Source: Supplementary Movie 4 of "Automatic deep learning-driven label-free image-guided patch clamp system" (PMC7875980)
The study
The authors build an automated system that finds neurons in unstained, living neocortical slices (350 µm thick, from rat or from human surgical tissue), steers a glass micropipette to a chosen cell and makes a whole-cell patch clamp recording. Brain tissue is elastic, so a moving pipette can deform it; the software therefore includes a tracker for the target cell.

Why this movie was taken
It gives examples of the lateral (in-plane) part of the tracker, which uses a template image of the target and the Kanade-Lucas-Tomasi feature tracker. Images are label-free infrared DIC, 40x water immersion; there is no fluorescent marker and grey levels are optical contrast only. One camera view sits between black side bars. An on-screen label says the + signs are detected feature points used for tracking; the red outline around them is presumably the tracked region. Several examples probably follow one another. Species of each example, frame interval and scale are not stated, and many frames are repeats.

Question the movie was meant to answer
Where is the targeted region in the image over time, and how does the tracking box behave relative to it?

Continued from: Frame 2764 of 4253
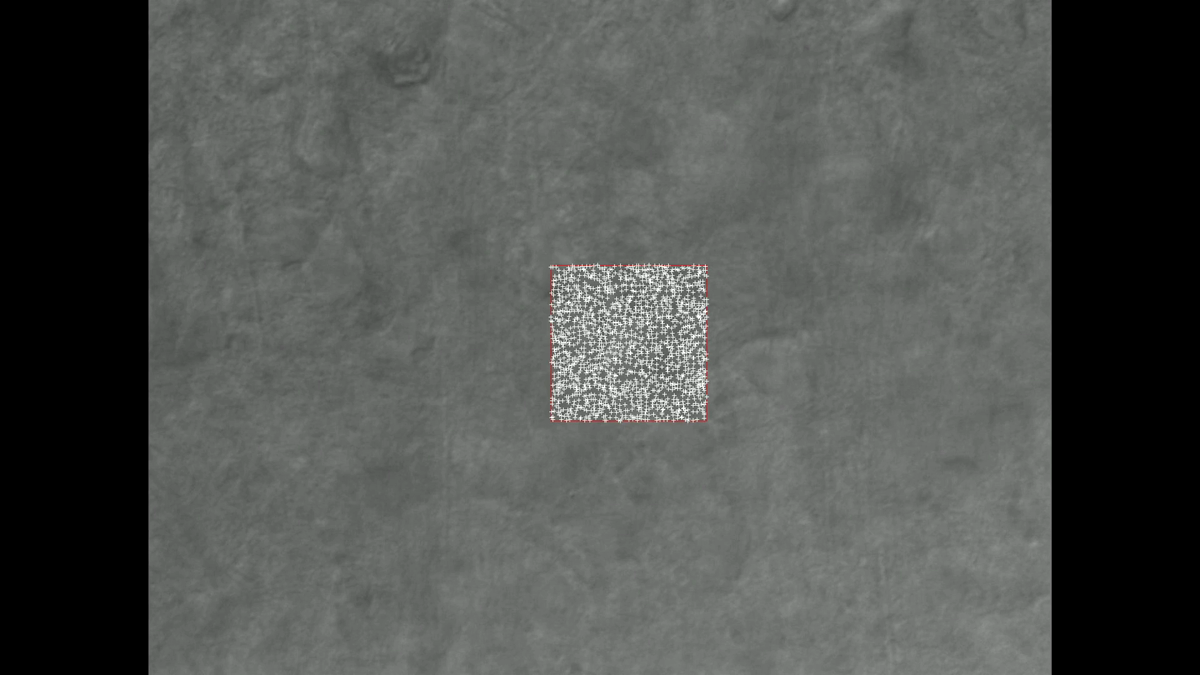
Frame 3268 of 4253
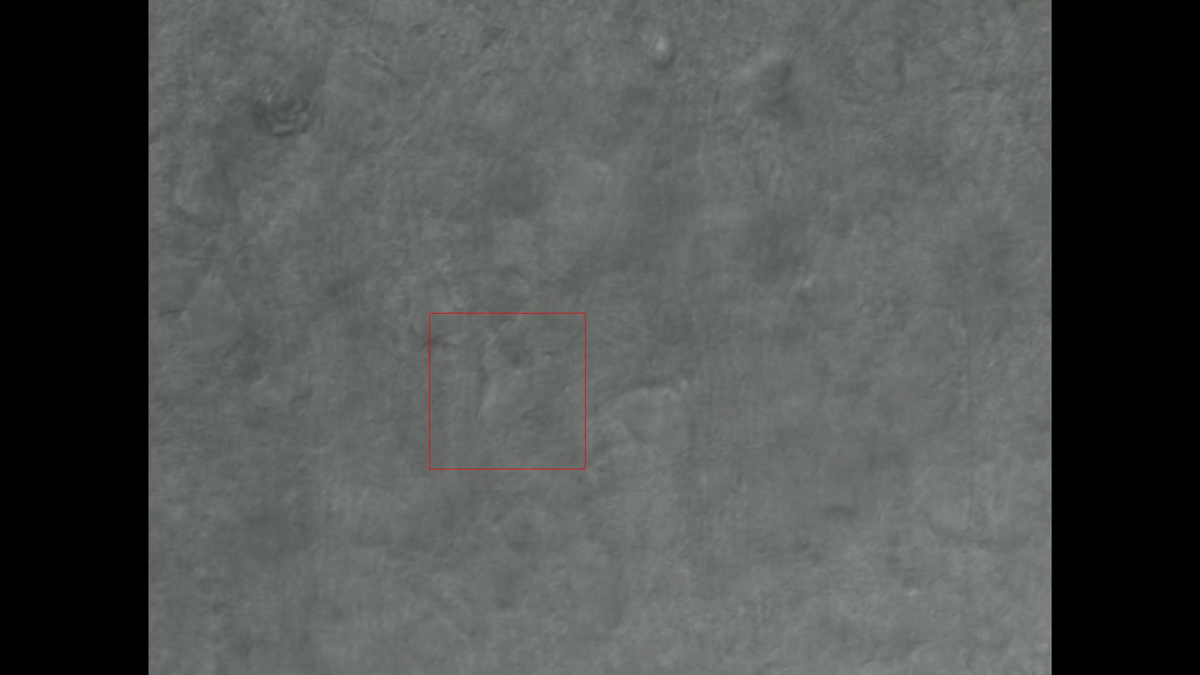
In this third example the slice is again carried whole, with no visible local deformation. After an initial rest, the target travels obliquely, slows before its farthest point, then reverses, more quickly later on, and passes its starting position sideways. The curved neighbouring profile and a distant rough-textured body share its displacement and keep their spacing, so the neuropil shows no stretch or shear. With no pipette visible, stage or microscope motion again fits better than elastic recoil, which should not overshoot this far or be uniform.

The exposed target region holds a pale, wedge-shaped profile with one bright edge, probably a soma tapering into a process, beside a small dark body that could be another cell. Their fixed arrangement explains why the region stays registered to them.

Tissue brought into view on the far side of the rough-textured body has crisper fibres and a rounded, soma-like profile. Patches of neuropil stay sharp or blurred as they cross the field, which supports uneven depth or surface height, rather than poor health, as the cause of the blur around the target.

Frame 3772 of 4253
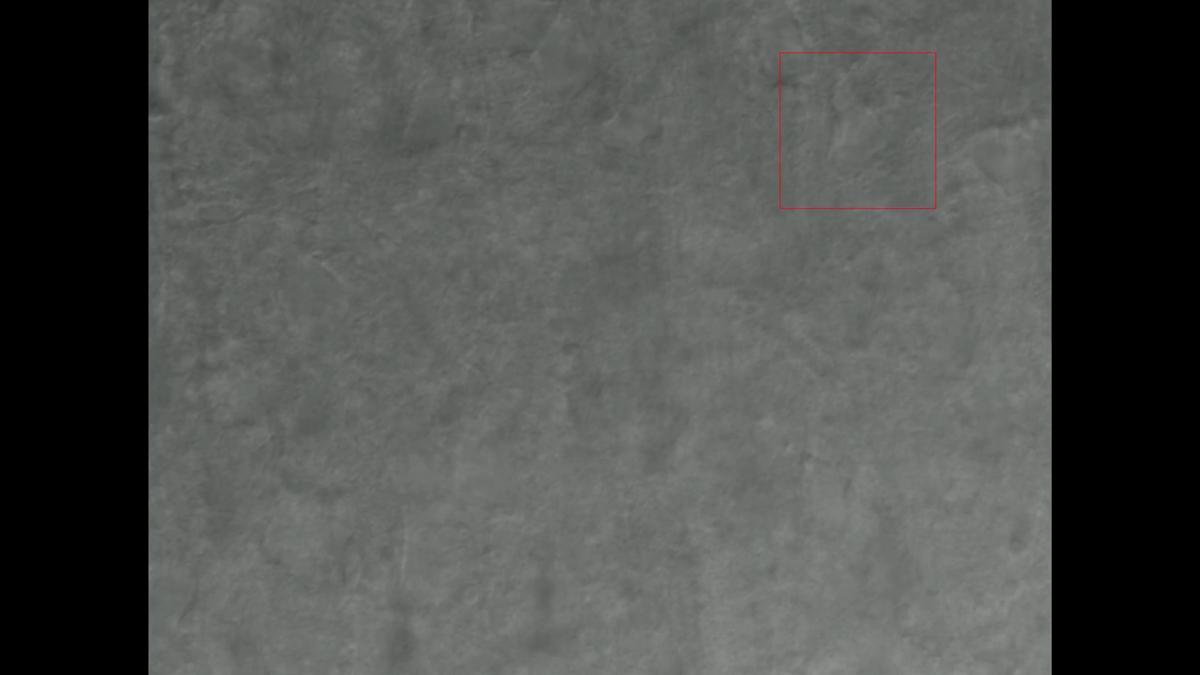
The slice is still being carried whole, without visible strain. The target region travels obliquely outward, stops briefly, returns close to where this interval began, pauses, then turns toward the opposite side. The curved neighbour keeps its spacing throughout, and the rough-textured body comes back into view at its original distance from the target. An elastic rebound would not be expected to pause and then carry the tissue far along a new direction, so stage or microscope motion remains the best reading. The wedge-shaped profile and small dark body stay registered within the region.

The excursion exposes a dark, cone-shaped profile that moves with the slice, which argues against a pipette tip and suggests a pyramidal soma narrowing into an apical dendrite. At the end, two blurred dark bodies come into view at the field's edge, one with a thin process extending the same way. They are the dark pyramidal-like profiles of the first two examples, recognisable by their spacing and surroundings. The cone therefore shares their polarity, while the target's wedge seems to narrow the opposite way, so its taper need not mark an apical dendrite.

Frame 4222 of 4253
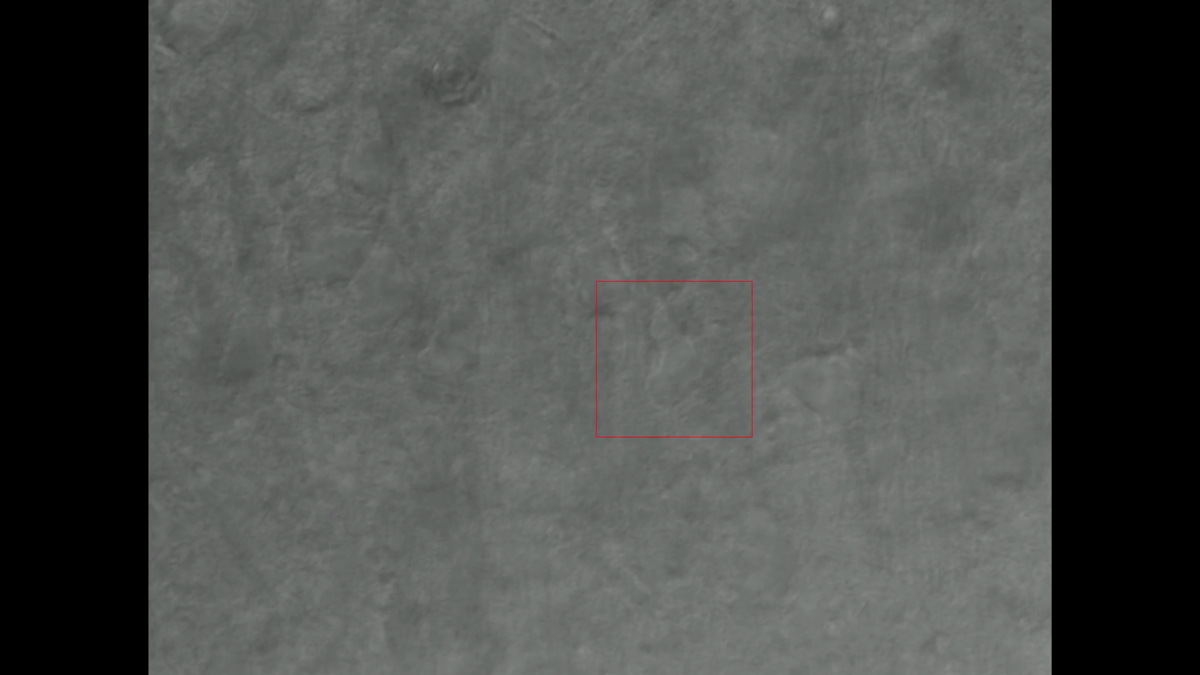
The slice is still being carried whole, with no sign of neuropil strain. The target first continues outward for a short way, reverses, drifts sideways, then moves obliquely through the field to the opposite side. There it slows, reverses again and comes back a little more than half that distance on a different line. The curved neighbour, the rough-textured body and a small bright rounded body on the far side keep their distances and directions from the target whenever they are in view. A local load should displace near cells more than far ones, so this uniformity, with no pipette visible, again points to stage or microscope motion. The target's wedge and small dark neighbour stay registered in the region because their surroundings keep their arrangement.

The dark cone-shaped profile returns at a fixed spacing, supporting its reading as part of the tissue. Farther toward the side to which it narrows, the far point exposes paired long parallel edges, probably an apical dendrite or a capillary, in crisper neuropil. That again favours uneven depth as the reason for the blur around the target. No example so far has shown how the tissue yields under a pipette.

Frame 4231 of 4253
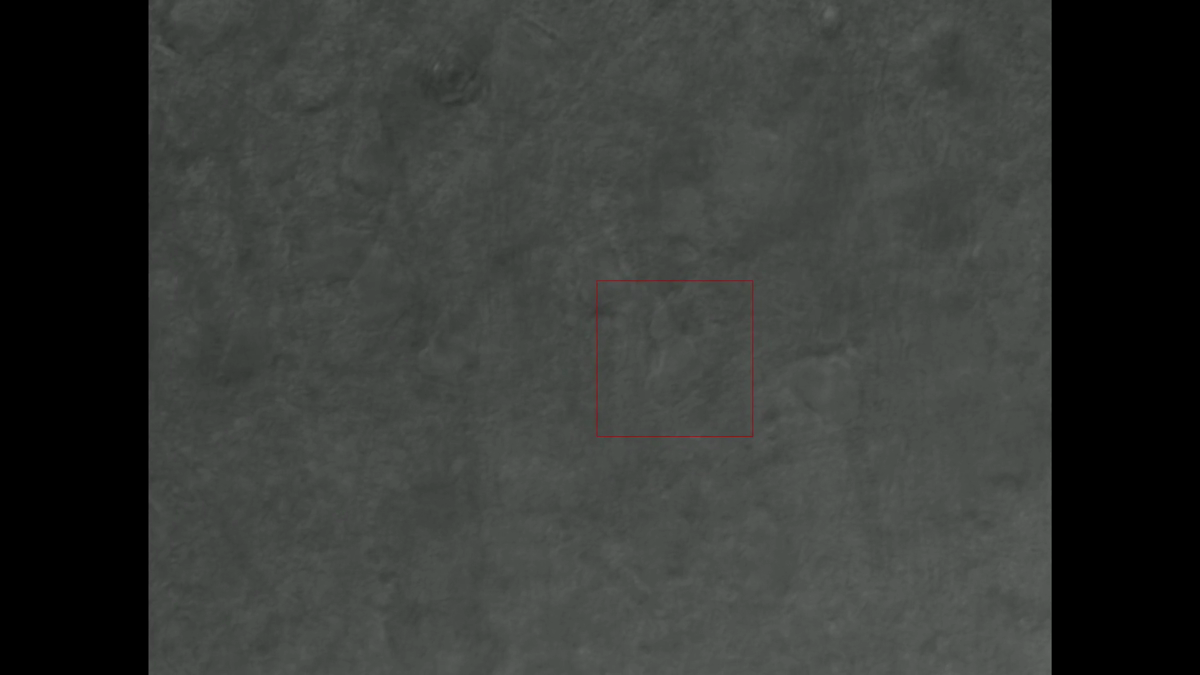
The slice is at rest and did not visibly change before this example ended. The target's wedge-shaped profile, its small dark neighbour, the curved neighbouring profile and the rough-textured body all hold their positions, and the target keeps its place within the tracking region. The tissue and the outline dim together in a video fade-out, so the darkening does not report swelling, death or any other change in the cells' optical properties.

No visible residual drift follows the last excursion, as expected if a stage stopped beneath unstrained neuropil, although the interval is too short to exclude slow viscoelastic creep. The curved neighbour shows a faint boundary on its other side as well, as it has through much of this example, enclosing a smooth, pale interior; this modestly favours a soma over a vessel wall. All three examples thus show intact local texture carried with the slice; how living neocortex yields and recovers around a pipette remains untested here.

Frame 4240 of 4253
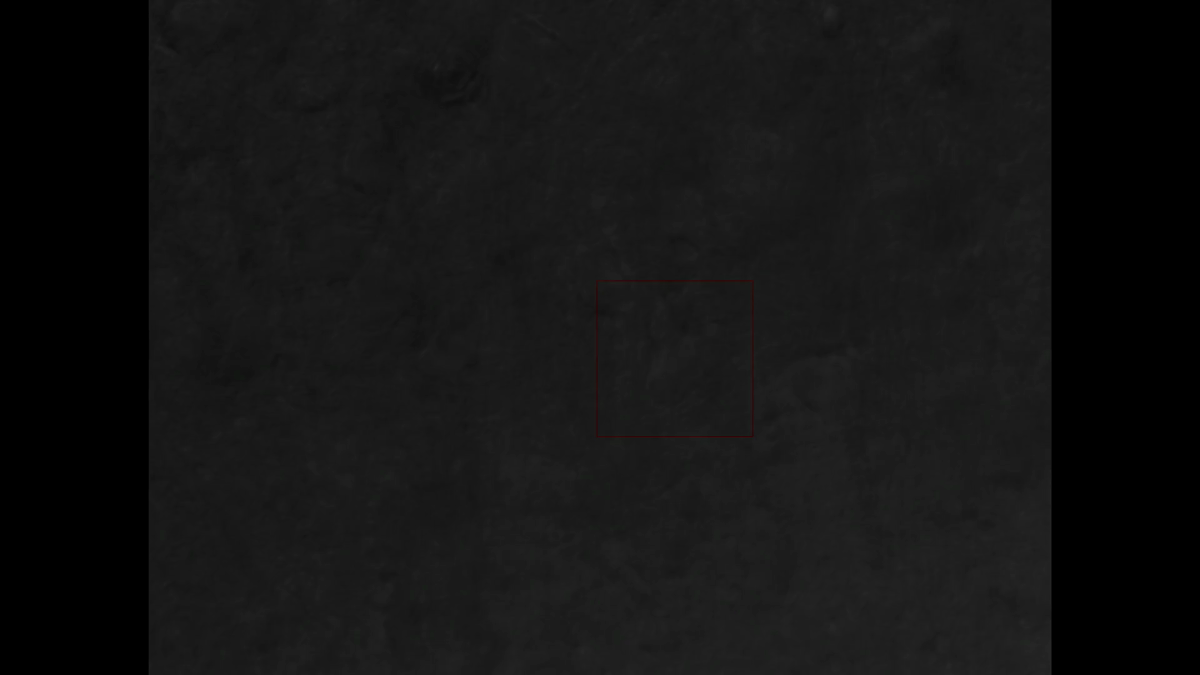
The slice did not visibly change as the view faded almost to black. The curved neighbour, the rough-textured body and the small bright rounded body keep their places for as long as they can be made out, and the target's faint bright edge stays at the same position within the tracking region. The tissue and the outline dim together, so the loss of contrast is the video fade and says nothing about the cells' health.

The continued stillness slightly lengthens the rest after the last excursion and still shows no viscoelastic creep, in keeping with a slice that was transported rather than strained. This is weak evidence, because the interval is short, the last frames may be repeats, and fine neuropil texture is now too faint to reveal small local shifts.

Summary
Living neocortex is an elastic network of somata, dendrites, glia and vessels coupled through adhesions and matrix. Local pipette loading would usually displace nearby cells more than distant ones. None of the three examples visibly shows such loading.

The examples come from overlapping fields of one slice: the same dark pyramidal-like cells appear in all three. In the first, the pale, elongated target soma rested (frames 226–235), was carried to both sides and then along the fibre axis, rested at frame 1540 and faded by 1549. After the frame 1576 title, a second target, a pale rounded soma beside a dark body, followed a similar path and ended almost where it began (about frames 1665–2641). The third field, probably nearer the pia and blurrier, rested at frames 2755–2764, moved obliquely with several reversals to frame 4222, then rested as it faded (frames 4231–4240).

Near and far cells kept their spacing from each target to within about 1–3% of the tracking region's width, so the slice was probably carried whole by stage or microscope motion. Membranes and processes kept their arrangement, giving each region a persistent DIC texture. Slow changes in fine texture probably reflect focus drift; no swelling, shrinkage or death was evident. Real durations are unknown.

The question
The targeted region began near the middle of each field and travelled with the tissue. In the first two examples it moved about two region-widths or more to either side, then roughly 1.3–1.6 widths each way along the fibre axis; it ended about 0.2 widths from its start in the first and almost at its start in the second. In the third it crossed the field obliquely several times and ended about 0.3 widths from its start. The box kept its size and orientation. Its target stayed in place within about 1% of the box width in the first and third examples, but slipped gradually by about 3% in the second.

The movie answers clearly for whole-tissue, in-plane movement. It answers only partly for patch clamping: no pipette, visible deformation or scale was shown, all three tests used one slice, and the third target's identity is uncertain.

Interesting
1. In the first example, dark profiles taper one way while the pale target tapers the other (frame 1522). The target could be an inverted pyramidal cell, an interneuron or a soma cut obliquely by the focal plane; the darkness could mean shrinkage or different depth. My confidence is low. Focal stacks, dye filling and firing recordings would distinguish these.

2. In the third field, crisp neuropil lies beyond blurred tissue, and the sharpness moves with it (frames 3268 and 4222). Uneven surface height, target depth or local myelin could explain this. I am moderately confident that it belongs to the tissue, but not of its cause. Surface mapping and myelin staining would test it.

3. The slice did not visibly creep after stopping (frames 1540 and 4231–4240), and cells seen again in later examples kept nearly the same spacing. This probably means that transport left the neuropil unstrained, although the rests were short and may contain repeated frames. Confidence is moderate. Mapping displacement around a pipette indentation, during and after release, with stage motion as control, would test it.

